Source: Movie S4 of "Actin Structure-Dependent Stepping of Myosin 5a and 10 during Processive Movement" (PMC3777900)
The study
The authors use purified proteins, not cells. They image single fluorescent myosins by TIRF microscopy on single actin filaments and on two-dimensional rafts of actin filaments cross-linked by fascin or α-actinin, and compare myosin 10 with myosin 5a.

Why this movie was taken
It is the myosin 10 on fascin-actin raft case. The motor is a bovine myosin 10 HMM-like fragment (amino acids 1-940) forced to dimerise by a GCN4 leucine zipper (m10-HMM-Zip). Its calmodulin is exchanged for Alexa Fluor 488-calmodulin, so green spots report labelled myosin. Rafts are made from rabbit skeletal actin and human fascin on a lipid monolayer, then transferred to a coverslip. Actin was labelled with rhodamine-phalloidin or phalloidin; no separate red actin channel is evident in the frames shown. Single panel, 49 by 95 pixels, 107 frames; the paper states 2 frames per second for all movies (0.5 s apart, about 53 s in total). The ATP concentration and the scale are not given for this movie.

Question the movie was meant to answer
What do individual myosin 10 molecules do on a fascin-actin raft: do they bind, stay, change position or leave, and over what distance and time?

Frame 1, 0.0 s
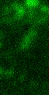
The system is a purified reconstruction of the filopodium core: myosin 10 dimers on a sheet of actin filaments cross-linked by fascin. Each head binds actin strongly when it holds ADP or no nucleotide, and lets go when ATP binds. The neck, which carries three calmodulins (PMC5025751), swings to drive a step toward the barbed end. In other work, fascin packs filaments into bundles of uniform polarity (PMC12086090), so a two-headed motor may find binding sites on neighbouring filaments as well as along one. Here the GCN4 zipper holds two heads together and the cargo-binding tail is absent, so any movement would reflect the motor and its track. The experiment asks how long each dimer stays bound and how far it travels before detaching.

At the start, Alexa 488-calmodulin reports myosin already concentrated at a few sites: a strong patch at the upper edge, a weaker one beside it, an oblique streak mid-field and faint signals lower down. The strongest patch may hold several motors, but a dimer can carry anything up to six labelled calmodulins and the field edge clips the patch, so brightness does not count them. The streak could be several motors lined up along filaments, or one moving during the exposure. Haze between spots may be unbound motor or free calmodulin. Actin is not visible, so track direction and polarity are unknown, and one frame cannot separate walking motors from stationary ones.

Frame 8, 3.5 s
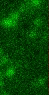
Myosin 10 dimers are exchanging rapidly on the raft, and a few signals also shift as walking motors would. The mid-field streak gathers into a compact signal by 1 s, and by 2 s myosin lies about a spot width farther up and right along the same line, where it then stays to 3.5 s. A motor may have walked along the streak's path and stopped, though exchange between two sites would look similar. A fainter signal near the streak's lower end holds position from 1 to 3 s, then disappears, probably by detaching when ATP releases both heads, though bleaching is possible.

The clearest candidate run is a myosin that appears near the right border at 2.5 s and advances obliquely downward by over a spot width in the next second, in two nearly equal shifts. If this is one dimer, its track has its barbed end that way, although separate binding events could still mimic it.

Near the left side, two signals converge into one brighter patch, suggesting motors overlapping or new arrivals. The upper-edge cluster persists but dims, and the lower-left site fades and regains myosin, consistent with repeated binding.

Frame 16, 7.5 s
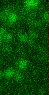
One myosin 10 signal makes a clean run downward while others hold still, so motors are already walking on this raft. The lower-right signal that appeared at 2.5 s continues in even shifts of about half a spot width per frame and reaches the lower edge by 5 s. It covers nearly three spot widths in 2.5 s on an almost straight path, which is what a processive dimer would do and is hard to get from chance binding. Its track probably has its barbed end toward the lower edge.

The lower-left site stays occupied and barely shifts throughout, which rules out drift as the cause. A weaker signal right of centre also holds position until about 7 s before becoming diffuse. These could be motors slow to release, blocked motors, or successive dimers using the same place.

The patch near the upper left separates into two signals at 4 s, looks like a single patch again by 6 s and ends slightly higher, so the earlier convergence was a temporary overlap. At 5 s, weak signal links it obliquely to the upper-edge cluster, probably motors sharing a filament path.

Another right-hand signal brightens at 4 s and is gone by 5 s, while by 7.5 s a strong signal appears above the lower-left site and others emerge mid-field. Those look like fresh binding.

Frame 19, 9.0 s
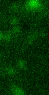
Myosin 10 dimers are doing two things at once: some stay bound in place while others arrive and leave within a frame or two. The lower-left motor and the one just above it hold their positions for the full 1.5 s, so the upper signal, new at 7.5 s, became a sustained attachment. Both look weaker at 9 s, but the background also darkens, so this need not mean lost motors. A smaller neighbour is gone by 8 s, probably detached.

The upper-left patch weakens sharply by 8.5 s, leaving only faint signals by 9 s, consistent with motors dissociating. At 8 s, myosin extends below the upper-edge cluster; by 8.5 s that extension is gone and the cluster is brighter and two-lobed. A motor may have walked up into the cluster, but separate release and binding fits equally well. At the lower edge, an oblique patch appears by 9 s, probably several motors landing or one moving during the exposure.

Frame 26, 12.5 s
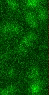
Several myosin 10 dimers now look as if they are walking, and most of the shifts run toward the upper edge. The motor above the lower-left site, which held still until 9 s, moves steadily upward by 11 s. Signals then lie farther along an oblique upward path through 12.5 s, with a second one trailing; the first may be the same motor continuing, but fresh binding could also explain it. A weak signal right of centre extends upward over 10 to 11 s, and by 12 s myosin lies still higher. The oblique patch at the lower edge gathers into a strong compact signal by 9.5 to 10 s, about a spot width up and left of where it landed, and then fades.

This shared direction fits fascin-bundled filaments of one polarity here, with barbed ends probably toward the upper edge. The steady downward run earlier, near the right side, means that not every filament need be oriented that way.

Not every motor advances: the lower-left site fades and is reoccupied in place. The upper-edge cluster stays strong to 11.5 s, weakens at 12 s, and by 12.5 s has lost more than half of its signal relative to the background, probably as several motors leave. New myosin binds at the lower right from 11.5 s. The rest of the field looks brighter at 12.5 s because the display rescales from frame to frame, so that general brightening is not recruitment.

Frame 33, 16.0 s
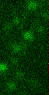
A myosin 10 signal now makes the clearest run toward the upper edge so far. It appears on the lower left by 13 s, strengthens by 13.5 s, then shifts upward and toward the left border through 16 s, covering about one and a half spot widths in 3 s. The weaker site below it barely moves over the same period, which argues against sample drift. This is what repeated ATP-driven stepping by one bound dimer, or a few travelling together, would produce, and it supports barbed ends toward the upper edge on this path.

The mid-field myosin, stretched out at 14 s, becomes compact by 15 s and edges upward to 16 s, probably also walking. Other motors stay briefly: the lower-right signal fades by 13.5 s, and another nearby strengthens at 15.5 s but is gone by 16 s, too abrupt for the general dimming.

The upper-edge signal remains weak after its loss at 12.5 s and now sits slightly lower, after myosin extended below it, so motors there are probably exchanging rather than staying fixed.

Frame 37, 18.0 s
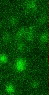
Several myosin 10 motors are now advancing at once toward the upper edge, strong evidence for directed stepping on neighbouring filaments of shared polarity in this part of the raft. The left-border motor continues its run, covering about another spot width in 2 s despite dimming at 17.5 s, so it has probably stayed bound for about 5 s. A second myosin, barely visible at 16 s, brightens to its right and moves up nearly as far by 18 s. It ends elongated along the path, perhaps because another motor joined it or it moved during the exposure.

The weaker mid-left motor climbs faster and reaches the mid-field group by 17.5 s. That group stretches and splits from 16.5 s, with one signal apparently continuing up and right. Their overlap makes identities uncertain.

The lower-left site fades, then brightens slightly lower at 18 s, probably new binding; its lack of upward movement again argues against drift. Upper-left myosin peaks at 17.5 s and is mostly lost by 18 s, consistent with a brief attachment.

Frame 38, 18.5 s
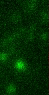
The two leading myosin 10 motors stay bound, but only one shows any hint of a further step. The left-border motor ends very slightly higher, in line with its earlier run yet too small a shift to count alone. Its neighbour to the right holds its centre, becomes compact and nearly doubles in strength relative to the background. A companion that made it look elongated at 18 s has probably closed up on it, so that two motors now overlap within one spot.

The rest of the field looks darker because the display rescales to this bright spot, so the fading at the upper edge and mid-field cannot be read as mass detachment. The left-border signal also looks weaker, but it stands about as far above the background as at 18 s, so there is no sign that it lost a motor or bleached. The weak signal below the mid-field group is no longer distinguishable, possibly through release. The lower-left myosin remains bound without climbing, so motors here still differ in whether they advance.

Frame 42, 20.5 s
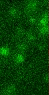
Two myosin 10 motors resume a parallel climb toward the upper edge, as expected if they are stepping along filaments of shared polarity. The left-border motor advances in small, fairly even shifts, more than half its spot width in 2 s, and has probably stayed bound for about 7 s. Its neighbour holds until 19 s, then moves nearly a spot width by 20.5 s. That delayed start may reflect a wait for ATP or a blocked site, but half-second frames cannot show single steps. The lower-left myosin again does not climb, and it weakens.

The left-border signal keeps about the same strength relative to the background, as a steadily bound motor would. The neighbour stays very strong to 20 s, then falls to about half by 20.5 s, so it has probably lost a companion, although bleaching of some labelled calmodulin is possible.

Near the right border, another myosin edges upward while a strong signal appears above it at 20 s, probably a fresh arrival. A mid-left signal brightens at 19 s, lies higher at 19.5 s, then disappears, probably through detachment after a brief run.

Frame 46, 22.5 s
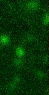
The two leading myosin 10 motors keep walking toward the upper edge, now at different speeds. The left-border motor moves in steady shifts, about one and a half spot widths in 2 s, and has probably stayed bound for about 9 s. Its neighbour covers about half that distance, and the weak mid-field signal barely moves, so drift cannot explain the runs. Unequal rates could come from chance waits for ATP or obstacles on the raft. The neighbour recovers a little from 21.5 s but does not return to the strength it had before 20.5 s, which fits the loss of a companion then.

The lower-left myosin, until now the one that did not climb, advances obliquely upward to 22 s, then weakens with a second signal behind it. A previously stalled motor may have restarted, but a fresh dimer is equally possible. Another myosin appears below the neighbour from 21.5 s and follows it. The upper-left signal disappears, probably by release, while motors near the right border climb and overlap, so their identities are uncertain.

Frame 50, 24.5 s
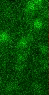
Two long-lived myosin 10 motors are still bound, but the left-border one has slowed while its neighbour keeps walking, the reverse of their earlier rates. The left-border motor shifts only about a third of its spot width in 2 s, probably having stayed attached for about 11 s; the field edge clips its signal, so its position is less certain. The neighbour climbs about a spot width, now veering right, perhaps following a bent filament or stepping onto an adjacent one.

By 23 s the follower is no longer separate and the neighbour is elongated downward, so the follower either caught up or released; later shapes do not settle this.

The lower-left pair brightens at 23 s, then is mostly gone by 23.5 s. One weak signal reappears at 24 s although the background recovers, which favours detachment. Near the right border, a strong motor binds at 24 s and fades by 24.5 s, while another strengthens higher up. The upper-edge cluster spreads into two lobes along an oblique line, probably motors separating or arriving.

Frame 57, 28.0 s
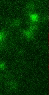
Myosin 10 dimers keep walking toward the upper edge, but at uneven rates. The long-lived neighbour moves nearly a spot width and a half up and right in 3.5 s, with a near-stop from 26 to 27 s. It slows as it reaches the place right of centre where weak myosin had held for several seconds, so motors may be waiting or crowding there. A weak follower below climbs roughly a spot width from 24.5 to 26 s, then is no longer separate; it may have caught up with the neighbour, brighter by 27 s, or detached. Near the lower left border, a faint signal at 25.5 s strengthens and climbs at least a spot width by 27.5 s, probably a new walker.

The left-border motor hardly advances, and a second signal joins below it by 27 s, so its final signal may be a replacement.

Above the neighbour, myosin appears at 27 s, and by 27.5 s signal lies about a spot width higher, then becomes very bright. That is faster than other runs toward the upper edge, and weak signal remains at the first site, so I favour fresh binding. The strong motor higher up at 24.5 s is gone by 25 s, while an upper-left one stays about 1.5 s without clear progress, consistent with brief attachments.

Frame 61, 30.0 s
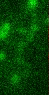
Myosin 10 dimers keep climbing toward the upper edge while traffic changes around them. The lower-left-border motor gives the cleanest run, advancing in every frame by more than its spot width in 2 s, as a processive dimer would. The oblique lower-left myosin brightens and climbs more slowly, then sits slightly lower at 30 s, a reversal small enough to be noise or a changed mix of motors.

The left-border signal is two-lobed at 28.5 s, then fuses, brightens and extends up and inward, so a follower probably caught up.

The bright upper motor stretches upward at 28.5 s, and by 29 s myosin is strong only near the edge. This could be a fast run, which makes my preference for fresh binding at 27.5 s less secure, but weak signal already lay there at 28 s, so exchange also fits. The long-lived neighbour's group extends up and right, then fades by 30 s although the background is not darker, probably as motors detach or bleach.

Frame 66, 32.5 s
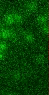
Myosin 10 dimers keep walking toward the upper edge, some veering right. The best run is right of centre, where a compact motor brightens at 30.5 s from the long-lived neighbour's faded group and advances in every frame, more than a spot width in 2 s. At least one motor therefore stayed bound or was quickly replaced, so the fading at 30 s did not empty that path.

The lower-left-border motor climbs over a spot width, mostly after 31 s, while another binds behind it at 32 s. In the left-border group, the leading motor separates from its follower, moving up and inward by 31.5 s. It is faint at 32 s, so the two higher signals at 32.5 s may include new arrivals. The trailing motor gains no ground.

The upper-edge and lower-left signals lose most of their brightness by 30.5–31 s while the left-border group stays bright, which favours detachment. A weak signal at the lower right shifts upward from 31.5 s, perhaps a new walker.

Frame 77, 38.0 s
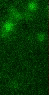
A myosin 10 motor makes one of the longest continuous runs so far. The lower-left-border motor advances toward the upper edge, with only a short halt near 33.5 s, covering more than two and a half spot widths in 5.5 s and veering inward, which is what a processive dimer, or a few dimers together, would do. If it is the same motor first seen near 25.5 s, it has probably stayed bound for about 12 s. The tail behind it at 38 s may be a follower.

Farther down, a weak signal holds until 34.5 s, then climbs over a spot width by 36 s and a little more before becoming indistinct. The bright runner right of centre seems to reach the right border by 33.5 s, stays there, and is mostly lost by 37 s.

At the place right of centre, a weak signal moves the other way. From 34.5 to 37 s it shifts downward in nearly every frame, by over a spot width, and strengthens at 37 s. This could be a motor on an oppositely oriented filament or a series of bindings. By 38 s myosin lies higher and to the right instead, too far for the same slow walker, so probably a fresh arrival.

Ahead of the long runner, myosin stretches along an oblique path at 34.5 s, becomes compact, then dims; this could be catching up or exchange.

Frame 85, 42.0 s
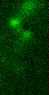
The long-running myosin 10 motor pauses, is apparently joined from behind, then walks on. From 38 to 40 s its leading signal barely advances while the trailing one closes the gap, and by 40 s they form one bright patch. The follower has probably caught up, which supports my reading of the tail as a second motor. The patch then moves up and inward by nearly a spot width by 41.5 s and stops again. If the original dimer is still in it, it has been bound for about 16 s.

Far below, a weak myosin makes the cleanest run here, climbing about two spot widths by 42 s, faster after 40 s. The same weak signal hardly moved until 39.5 s, so pauses are not confined to crowded motors.

The right-hand motor is gone by 38.5 s, so the attachment there did not last. Another binds lower by 39.5 s, climbs about a spot width by 40.5 s and is lost by 41.5 s. Myosin right of centre, below the runner, is already present at 41 s and strengthens by 41.5 s, so it bound there independently rather than leaving the runner; this place has been occupied repeatedly.

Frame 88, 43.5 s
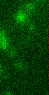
The paused myosin 10 group starts walking again, so its stop at 41.5 s was a pause rather than a permanent block. Its bright signal advances up and inward in every frame, more slowly at first, and covers about a spot width by 43.5 s while staying compact. If the original dimer is still in it, that motor has been bound for about 18 s. The myosin below and to its right also climbs from 42.5 s but dims as it goes, so its new binding became a short run that is probably ending by release or bleaching.

Behind them, the raft is gaining motors. Weak myosin near the left border brightens and shifts upward by 43 s, then a strong elongated signal lies more than a spot width higher by 43.5 s. That jump far outpaces the runner, and weaker signal remains behind, so I favour fresh binding, perhaps of several motors, over one fast walker. Myosin at the upper edge brightens at 42.5 s and is mostly lost by 43 s, probably a brief attachment.

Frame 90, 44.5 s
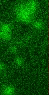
Several myosin 10 groups advance together toward the upper edge, at unequal speeds and on slightly different paths, as motors stepping on shared-polarity filaments would. The left-border group moves up in both frames, rather more than a spot width in 1 s, and resolves into two signals, so it probably holds at least two motors. The long-running group covers a shorter distance, up and inward, and closes on the myosin ahead until their signals merge. The leading signal shifts mainly sideways, with little net climb, so drift cannot explain the runs.

The myosin below and right of the runner moves further up and right and is stronger by 44.5 s, so my suggestion that its run was ending was wrong. Two weaker mid-left motors climb by about a third to half of a spot width, and another at the bottom moves further into the field, probably a walker arriving from below. The background also rises at 44.5 s, so brightening alone does not show recruitment.

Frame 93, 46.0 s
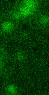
Myosin 10 motors keep stepping toward the upper edge, and their groups reshape because members advance at different rates. The two-lobed left-border group becomes one compact signal by 45.5 s, then moves up and inward by 46 s. Its trailing motor probably caught up, since the signal stays bright at 45.5 s, although release would look similar.

The merged upper group stretches along an oblique line at 45 s. Its brighter part then moves up and right to the edge, while weak myosin stays behind at about the same place, so at least one motor has paused or newly bound there. The myosin at right veers up and right by nearly a spot width and dims at 45.5 s, yet is still present at 46 s.

Of the two mid-left motors, the upper is lost by 45 s, probably by detachment, and the lower climbs about two-thirds of a spot width while weakening. The bottom motor holds still until 45.5 s, then advances only slightly, so unequal pauses persist even away from crowding.

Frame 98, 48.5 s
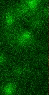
A mid-left myosin 10 motor makes a fast, sustained run while the bottom motor stays bound without climbing, so stepping and stalling still coexist on one raft. The runner, which was weakening before, advances up and right at every sampled time, covering about two and a half spot widths in 2.5 s, roughly twice the pace of the long left-side runs. It is diffuse at 47.5 s, then brighter and elongated, so a second motor has probably joined it or bound behind it, which may inflate its apparent pace. The bottom motor only shifts slightly back and sideways, which again rules out drift as the cause of the run.

The bright part of the upper group draws away from its weak trailing myosin, becomes compact by 47 s, and slows near the edge after 47.5 s. The left group stretches along an oblique path at 47 s, is compact farther back at 47.5 s, and stretches again. This suggests leaders advancing or leaving while others stay or bind, rather than a motor walking backward. At the right border, myosin brightens, climbs by 47 s and is mostly lost by 48 s, probably by detachment or bleaching.

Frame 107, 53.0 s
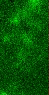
Myosin 10 traffic continues to the end of the movie, with runs ending as other motors bind behind them. The mid-left runner stalls near 49 s, fades by 50 s and is no longer distinct at 51 s, although nearby motors remain visible, so it probably detached. A weak left-border motor meanwhile climbs over two spot widths by 53 s, apparently a new run.

The left group changes too quickly to trace each dimer. A compact signal below it holds from 51 to 52 s and is then lost, probably by release. A separate one, already a spot width higher at 52 s, moves up and right by nearly a spot width to become the bright signal at 53 s. At 51.5 s, myosin lines an oblique path to the upper edge, the same route earlier left-side groups took, so motors probably share one set of aligned filaments.

The bottom motor shifts down and left to the field edge by 50 s. Its backward shift at 48.5 s therefore continued, so it was not simply stalled; replacement or an oppositely oriented filament could explain it. The background rises by 53 s, so the broad mid-field signals are only tentative new binding.

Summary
Myosin 10 dimers bind a fascin-cross-linked actin raft, and many walk along it before release. Known motor biochemistry explains the pattern: ATP binding releases one head while the other holds, so a dimer can step repeatedly until both heads let go.

Up to about 9 s, exchange and stationary binding dominate, but one motor near the right side runs steadily downward from 2.5 to 5 s, nearly three spot widths. From about 10 s most shifts go toward the upper edge. The left-border motor, first seen at 13 s, climbs about five spot widths by 24.5 s, then slows. Its neighbour, visible from 16 s, climbs nearly six by 29 s and perhaps continues to the right border by 33.5 s. A third, from about 25.5 s, climbs about seven by 43.5 s, with a pause from 38 to 40 s as a follower catches up. A mid-left motor runs faster from 46 to 48.5 s and is lost by 51 s. Arrivals and departures continue to 53 s.

The common direction fits neighbouring filaments of shared polarity, probably with barbed ends toward the upper edge. The opposite run suggests that a few filaments are oriented the other way. Actin is not visible, so neither is proved.

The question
The movie answers it largely. Myosin 10 binds, stays, moves and leaves. Short frame-to-frame shifts go up about four times as often as down. Meanwhile the upper-edge site and one right of centre keep their places for most of the movie, so drift is not the cause. Clear runs cover roughly one to seven spot widths over about 2–17 s, if each long run is one dimer or a few travelling together. The long left-side runs average just under half a spot width per second; the downward run and the run at 46–48.5 s are about twice as fast. Brief attachments last a second or less. In the companion movie on an α-actinin raft, the same motor shows far fewer steady runs, though fewer spots are visible there.

Distances in micrometres and speeds cannot be given without a scale. Crowding and bleaching blur motor identity and run ends, field edges truncate runs, and half-second frames hide single steps. The display rescales from frame to frame, so general brightening or dimming is not recruitment or loss. This movie alone gives no comparison with myosin 5a.

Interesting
1. Motors pause and restart, sometimes when a follower catches up (38–43.5 s), but also when isolated (until 39.5 s), and the neighbour slows at the site right of centre (26–27 s). Obstacles, ATP waiting or motor interference could cause this. I am fairly sure of the pauses, not the cause. Sparser motors, varied ATP and faster imaging would separate these.

2. Successive left-side runs follow the same route: up the left border, then veering inward along one oblique line to the upper edge. A shared curved or angled filament path explains this better than each motor switching at random. Switching remains possible, since myosin 10 steps sideways in filopodial bundles in other work (PMC5346999). The common route is fairly certain; its cause is not. Aligned actin images and nanometre tracking would test it.

3. Some signals go against the main traffic: the clean run at 2.5–5 s, a weak one right of centre at 34.5–37 s, and the bottom signal, which moves back toward the lower edge from about 46.5 to 50.5 s. Oppositely oriented filaments are the likeliest explanation for the first; successive binding could explain the others. Single backward steps are known for this motor (PMC5025751), but a steady reverse run is not expected. Polarity-marked actin and sparse two-colour labelling would distinguish these.

